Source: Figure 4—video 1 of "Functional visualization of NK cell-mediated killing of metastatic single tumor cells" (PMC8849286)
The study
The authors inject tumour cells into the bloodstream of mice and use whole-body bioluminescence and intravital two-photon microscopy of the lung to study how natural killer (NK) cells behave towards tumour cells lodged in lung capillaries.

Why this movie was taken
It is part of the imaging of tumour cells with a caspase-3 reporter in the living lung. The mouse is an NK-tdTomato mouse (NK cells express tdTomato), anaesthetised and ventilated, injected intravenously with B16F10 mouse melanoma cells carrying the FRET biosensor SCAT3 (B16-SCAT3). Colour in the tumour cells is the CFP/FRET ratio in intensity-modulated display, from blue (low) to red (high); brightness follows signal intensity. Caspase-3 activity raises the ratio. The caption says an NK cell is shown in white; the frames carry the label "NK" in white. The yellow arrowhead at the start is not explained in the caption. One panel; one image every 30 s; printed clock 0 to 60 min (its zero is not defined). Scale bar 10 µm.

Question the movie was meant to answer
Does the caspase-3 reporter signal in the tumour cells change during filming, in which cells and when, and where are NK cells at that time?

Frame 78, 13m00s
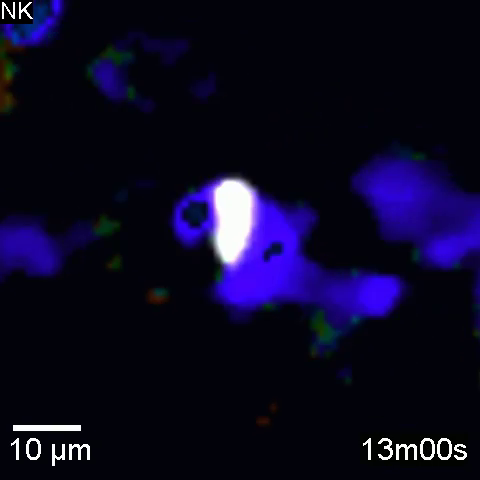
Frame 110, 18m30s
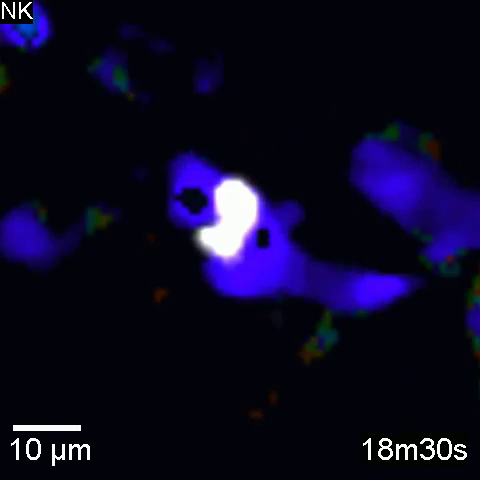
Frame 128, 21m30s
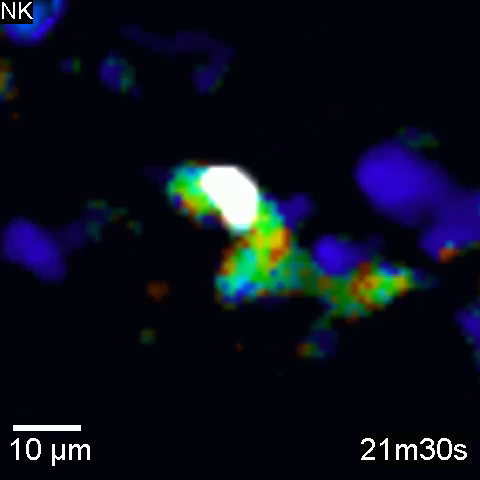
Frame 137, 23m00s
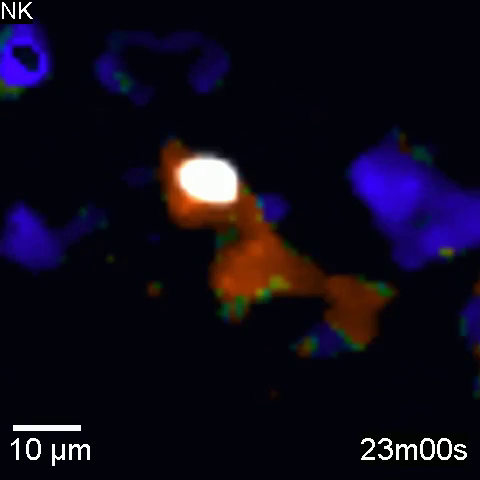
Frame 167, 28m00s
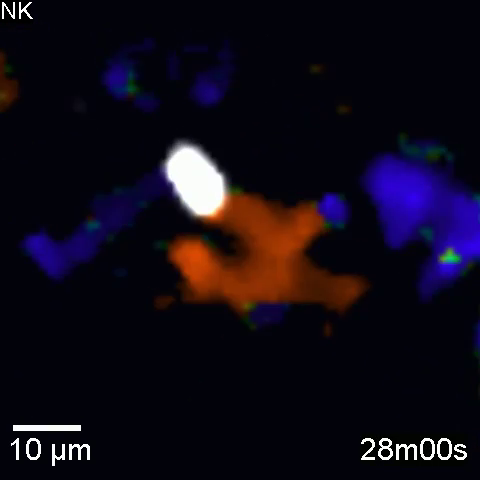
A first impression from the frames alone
All-or-none caspase-3 switch in one NK-engaged cell after a silent delay of about 12 min. Seen: with one NK cell lodged in its notch since 9m30s, the central cell keeps a low ratio until about 20m30s. It is patchy at 21m00s, raised almost everywhere at 21m30s and near-uniformly high by 22m30s to 23m00s. Attached or nearby low-ratio bodies do not change. Known: caspase-3 activation is often switch-like after a variable delay, and granzyme B can start it. Inference: the delay probably reflects recognition, granule delivery and upstream signalling, and the fast rise reflects amplification in shared cytoplasm. Granule delivery is not visible, so cause is not proven.

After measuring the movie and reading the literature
NK contact precedes a delayed, abrupt tumour-cell caspase rise
In one melanoma cell in a living mouse lung, a death-enzyme reporter stayed quiet for about 16 minutes after a natural killer cell first touched it and then rose throughout the cell within a few minutes, an event the source paper itself reports and plots.

One of three tumour cells touched by the natural killer (NK) cell in this movie converted, so the finding describes one event. The test that would prove NK cause, conversion of SCAT3 cells without NK contact or in NK-depleted mice, cannot be run here.

The NK cell touches the right-hand melanoma cell at about 1.5 to 9 min, reaches the far process of the central cell at 5m30s, lies in that cell's notch from about 9m30s, and touches a dim left cell at about 25 to 32 min. The central cell's displayed-colour index is 0.006 +/- 0.004 before 20 min. It then climbs from 0.02 at 20m30s to 0.15, 0.56, 0.85 and 0.97 in successive images, in arm, body and far process almost together, and stays high after the NK cell leaves. The right cell body stays at or below 0.04 for about 50 min after its contact. The left cell does not convert either, but was followed for only about half an hour. The rise is therefore real and local to one cell.

Two parts of the first description need correcting. From first contact the delay is about 16 min; 12 min counts only from lodging in the notch. And colour overstates the sharpness: 10 to 90% takes about 1.3 min in colour, but roughly 3 to 3.5 min, with a slow foot, in the authors' ratio trace (read by eye). 'Steep, near-complete rise after a lag' is fair; 'all-or-none' is not shown.

The likely cause is NK-induced apoptosis (about 0.8). Delivery is not visible and the reporter is blind to pathway, so granzyme B, the make-up of the delay and amplification are inference. Against NK cause stand the two touched cells that did not convert and orange bodies seen without a visible NK cell. For it stand the timing and, in other cells, the paper's calcium data, which depend on Necl5/Nectin2.

The source paper already reports this event: 16 min in the text, the same frames in Fig 4A, the trace in Fig 4B, 18% of 107 contacts in Fig 4C and the spread of lags in Fig 4D. Fig 3 uses the same cells but shows no ratio. Delayed caspase-3 signals are also known for CTLs on B16 cells in liver and NK cells in vitro.

What is left is within-cell synchrony in one cell. A hint that the first-touched process led by one frame fails after brightness matching. Interest is low.

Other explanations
1. Death unrelated to this NK contact (shear, laser, lodging, or an earlier NK visit before filming). For: no contact-free rate; 2 of 3 touched cells did not convert; orange bodies appear at the left edge from about 6 min and lower right from about 53 min with no visible NK cell, although they are cropped, dim and of unknown history. Against: close timing with sustained contact and the paper's pooled Necl5/Nectin2 calcium data. About 0.17.
2. Focus, movement or tdTomato crosstalk. Against: the rise includes the far process away from the NK cell, persists after the NK cell leaves at about 33 min, and the right cell body stays <=0.04; the paper's ratio trace shows the step. For: brightness fell at the same time, which reporter cleavage could also cause. About 0.03.
3. Display scaling makes the step look sharper. Partly right; it does not create the step.
4. Death-receptor route rather than granules: not excluded.
5. The effective clock starts only on entering the notch (9m30s), giving a 12 min lag: compatible, untestable without a delivery signal.

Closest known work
Nearest: PMC8849286 (opened), the same movie, cell, lag and trace. Left as new: only the near-synchrony of three compartments in this cell, and the tally that 1 of 3 touched cells converted, which fits the paper's 18%.
PMC7681101 (opened): intravital caspase-3 FRET in B16 cells attacked by CTLs in liver; same long contact then FRET loss, around 20 min to complete in most cells; calcium about 40 min earlier. Differs: CTLs, liver, slower.
PMC6092488 (opened): NK cells on HeLa, caspase-3 about 6 min after granzyme B activity. Differs: in vitro, separates the two steps.
PMC3503975 (opened): caspase-8/caspase-3 FRET; local caspase-8 stimulus spreads over the cell with a lag of minutes. Differs: in vitro, no NK cell.
PMC7386628 (opened): simulations of delayed multiple-hit killing by T cells. Differs: modelling.
The 'variable-delay, snap-action' caspase switch is recalled knowledge; PMC2592357 could not be read and searches did not return it.

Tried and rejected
- Ordered front away from the NK cell: Spearman index against distance -0.06 at 21m00s, -0.22 at 21m30s, -0.28 at 22m00s; weak, no ordered profile. That mask dropped index <0.3 from 21m30s, so compartments were remeasured without a threshold.
- Far-process-first: inconsistent after brightness matching.
- General focus or drift artefact: right cell flat across brightness bins and its body flat to 60 min.
- Conversion of other touched cells: 0 of 2. The top bodies came within about 2 um of the NK cell at times and showed no sustained high ratio, but are too dim and fragmented to count.
- Dim pixels of the far process already read 0.10 to 0.30 at 19.5 to 20 min, so dim edges are noisy and a slightly earlier onset there cannot be excluded.

